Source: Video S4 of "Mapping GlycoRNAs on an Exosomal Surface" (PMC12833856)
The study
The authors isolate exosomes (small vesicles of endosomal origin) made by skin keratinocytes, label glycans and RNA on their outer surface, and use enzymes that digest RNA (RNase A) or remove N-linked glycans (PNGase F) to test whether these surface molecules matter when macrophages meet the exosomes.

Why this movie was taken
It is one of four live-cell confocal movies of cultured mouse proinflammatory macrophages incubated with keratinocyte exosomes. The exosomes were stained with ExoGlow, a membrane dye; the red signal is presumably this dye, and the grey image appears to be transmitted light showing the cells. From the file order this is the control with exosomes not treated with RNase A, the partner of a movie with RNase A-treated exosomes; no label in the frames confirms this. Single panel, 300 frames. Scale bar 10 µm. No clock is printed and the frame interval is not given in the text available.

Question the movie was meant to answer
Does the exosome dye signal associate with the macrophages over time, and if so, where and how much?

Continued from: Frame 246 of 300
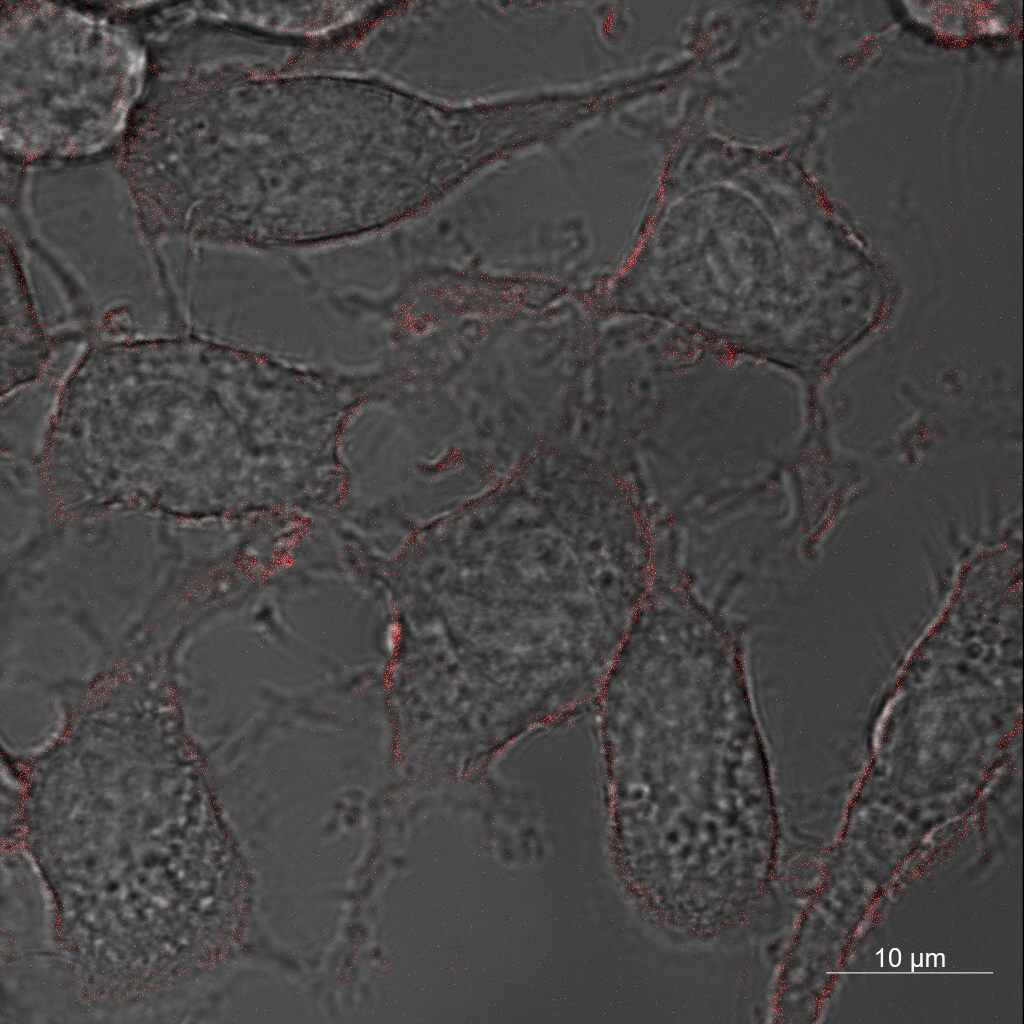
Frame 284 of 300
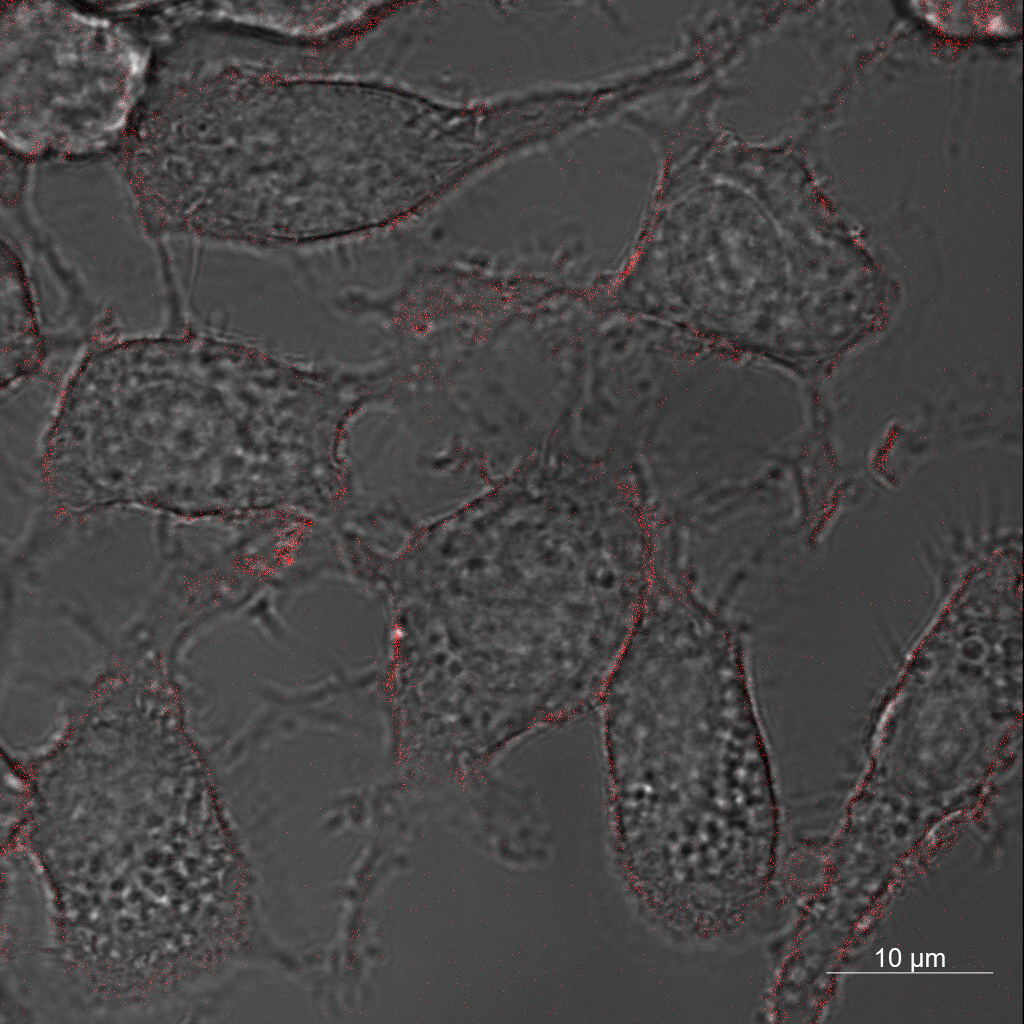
The macrophages reach their highest ExoGlow early in this interval, at about frame 255, and then stop gaining. The margin signal slips by about 5% and the substrate signal falls too. The loss is uneven: the upper-right and central cells and the thin sheet dim, while the oval and upper cells hold steady. Bleaching alone should dim all cells, so a shift in focus, local membrane movement or falling supply probably contributes.

The surface keeps turning over its folds. The labelled loop on the left cell's upper margin stands as a small ring early in the interval, then crumples and sinks to a low, still-labelled stub. A ruffle folding back or a bleb retracting would do this. No labelled vacuole appears beneath it, so there is no sign that it closed into a macropinosome. In the cleft beside the oval cell, dye spreads around more of the rounded body's rim, and the far-right cell's margin still curves around it.

A kinked, strongly labelled strip appears late on the substrate beyond the upper-right cell's lower extension, where faint membrane pieces lay before. It is probably thin membrane folding up on itself, though a drifting fragment is possible.

Vacuoles become more distinct in the oval, lower-left and far-right cells, and several now show in the central cell. They remain without clear dye.

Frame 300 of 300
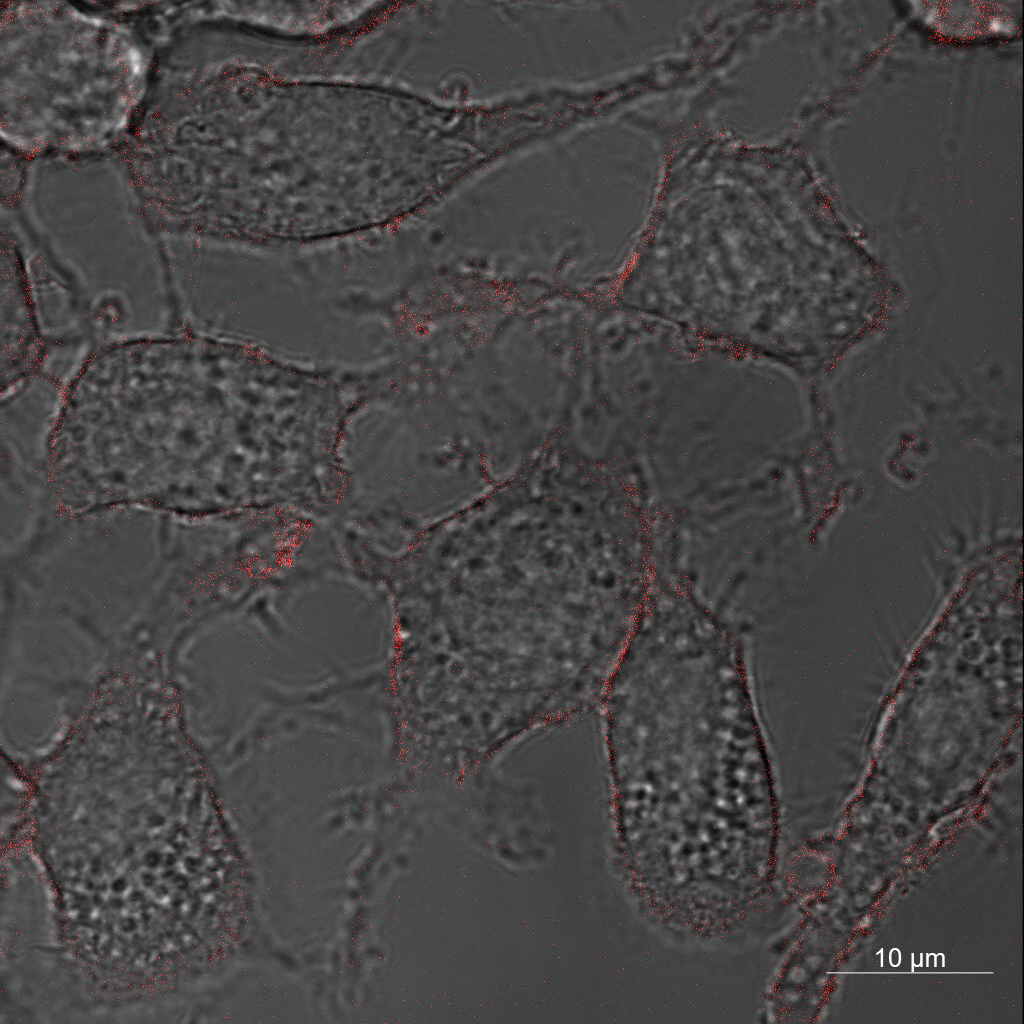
The macrophages finish with ExoGlow slightly past its maximum and still mostly at the surface, while that surface keeps folding. The stub on the left cell's upper margin lengthens into a short labelled spike, then curls within a few frames into a small ring standing just off a now smooth edge. A second ruffle or bleb from the same active site would explain this. The ring may have pinched off or may keep a stalk out of focus, but it lies outside the cell body, so it is not an endosome carrying dye inward.

The rounded body between the oval and far-right cells now has a nearly complete dyed rim, about 3 µm across, brightest where the far-right cell's margin cups it. It could be a dyed bleb held between two cells or the start of engulfment; it has not been seen to enter either cell.

The labelled strip beyond the upper-right cell's extension coils into a beaded, S-shaped piece and its label weakens, which fits an isolated membrane remnant folding up. Vacuoles stay prominent in the lower-left, oval and far-right cells, without clear dye.

Across the movie, the macrophages acquired dye at the surface gradually. Docked exosomes and dye transferred to the plasma membrane remain indistinguishable, and uptake is unproven.

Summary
Macrophages sample their surroundings with actin-driven ruffles and thin processes. In macrophages generally, vesicles that dock on this surface may be endocytosed or may pass their lipids to the plasma membrane. No clock is given, so times are frames. The paper's PNGase F-untreated movie carries a clock with 6 s per frame; at that rate this movie would last about 30 minutes, but this is unconfirmed.

To frame 26 the spread cells carried only faint, stable specks while they reshaped their edges. From about frames 30-40 signal appeared on margins, processes and, weakly, open substrate. Between 60 and 100 the substrate stayed level while margins tripled, so dye was collecting on membrane. Margin signal then climbed steadily on every cell, slowing only slightly, to a maximum near frame 255, and slipped modestly and unevenly by 300. Folded membrane, notably the knot between the left and central cells, became among the most densely labelled sites.

Ruffles, loops and retracting processes kept rearranging the labelled membrane. Vacuoles became prominent from about 200 in some cells without matching dye. Nuclear outlines faded, in two cells already by 60, so a focus or cell-height change may contribute.

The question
The movie answers partly. ExoGlow does associate with the macrophages over time: the displayed signal over the whole field rises about twentyfold from the start to frame 255, then drops by about a tenth. It lies mainly at the cell surface, on margins, contacts, processes and folds, while the deeper cytoplasm stays sparse. A few weak cytoplasmic puncta exist from the first frames, so they do not show new uptake. These are relative values from the displayed movie, not amounts of exosome.

In the RNase A-treated partner movie, signal stays at its low starting level for all 300 frames, with no outlines forming. That fits a need for surface RNA, but it is one movie per arm, the magnification differs slightly, and matched vesicle number, dye load and settings cannot be checked here.

The movie does not show whether the dye marks docked exosomes, vesicles fused with the membrane, or dye that left them. In another cell type, lipophilic dye transfer did not track vesicle content, and proteins and lipoproteins carried dye too (PMC5699187). No labelled compartment was clearly seen forming and moving inward. A dye-only control is needed.

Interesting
1. Vacuoles crowd the oval, lower-left and far-right cells by frames 246–300, without obvious dye. They could be swollen endosomes, macropinosomes or lipid droplets, or a sign of imaging stress. I am fairly sure they become more visible; the upper cell changes much less, so focus alone is unlikely. Z-stacks, LysoTracker, dextran and a lipid-droplet stain, with exosome-free and unilluminated controls, would separate these.

2. A patch on the central cell's left edge and the knot beside the left cell stay strongly labelled from about frame 132. The knot keeps gaining to the end, even after most margins stop. They could be vesicle-trapping sites or simply folded membrane. An independent membrane dye plus exosomes carrying a tagged tetraspanin would show whether vesicle protein is enriched there.

3. A rounded body in the cleft between the oval and far-right cells gains a dyed rim about 3 µm across, while the far-right cell's margin bows around it. It could be a bleb pressing on a neighbour or early engulfment of membrane. The cupping is clear, the cause is not. 3D imaging with an actin reporter and differently labelled neighbours would tell.

4. Labelled membrane pieces lie outside cell bodies at frame 300, including the S-shaped strip and the small ring above the left cell. They may be retraction remnants or shed membrane; detachment is only moderately likely. Fast 3D imaging with a membrane reporter, with and without actin inhibition, could test this.

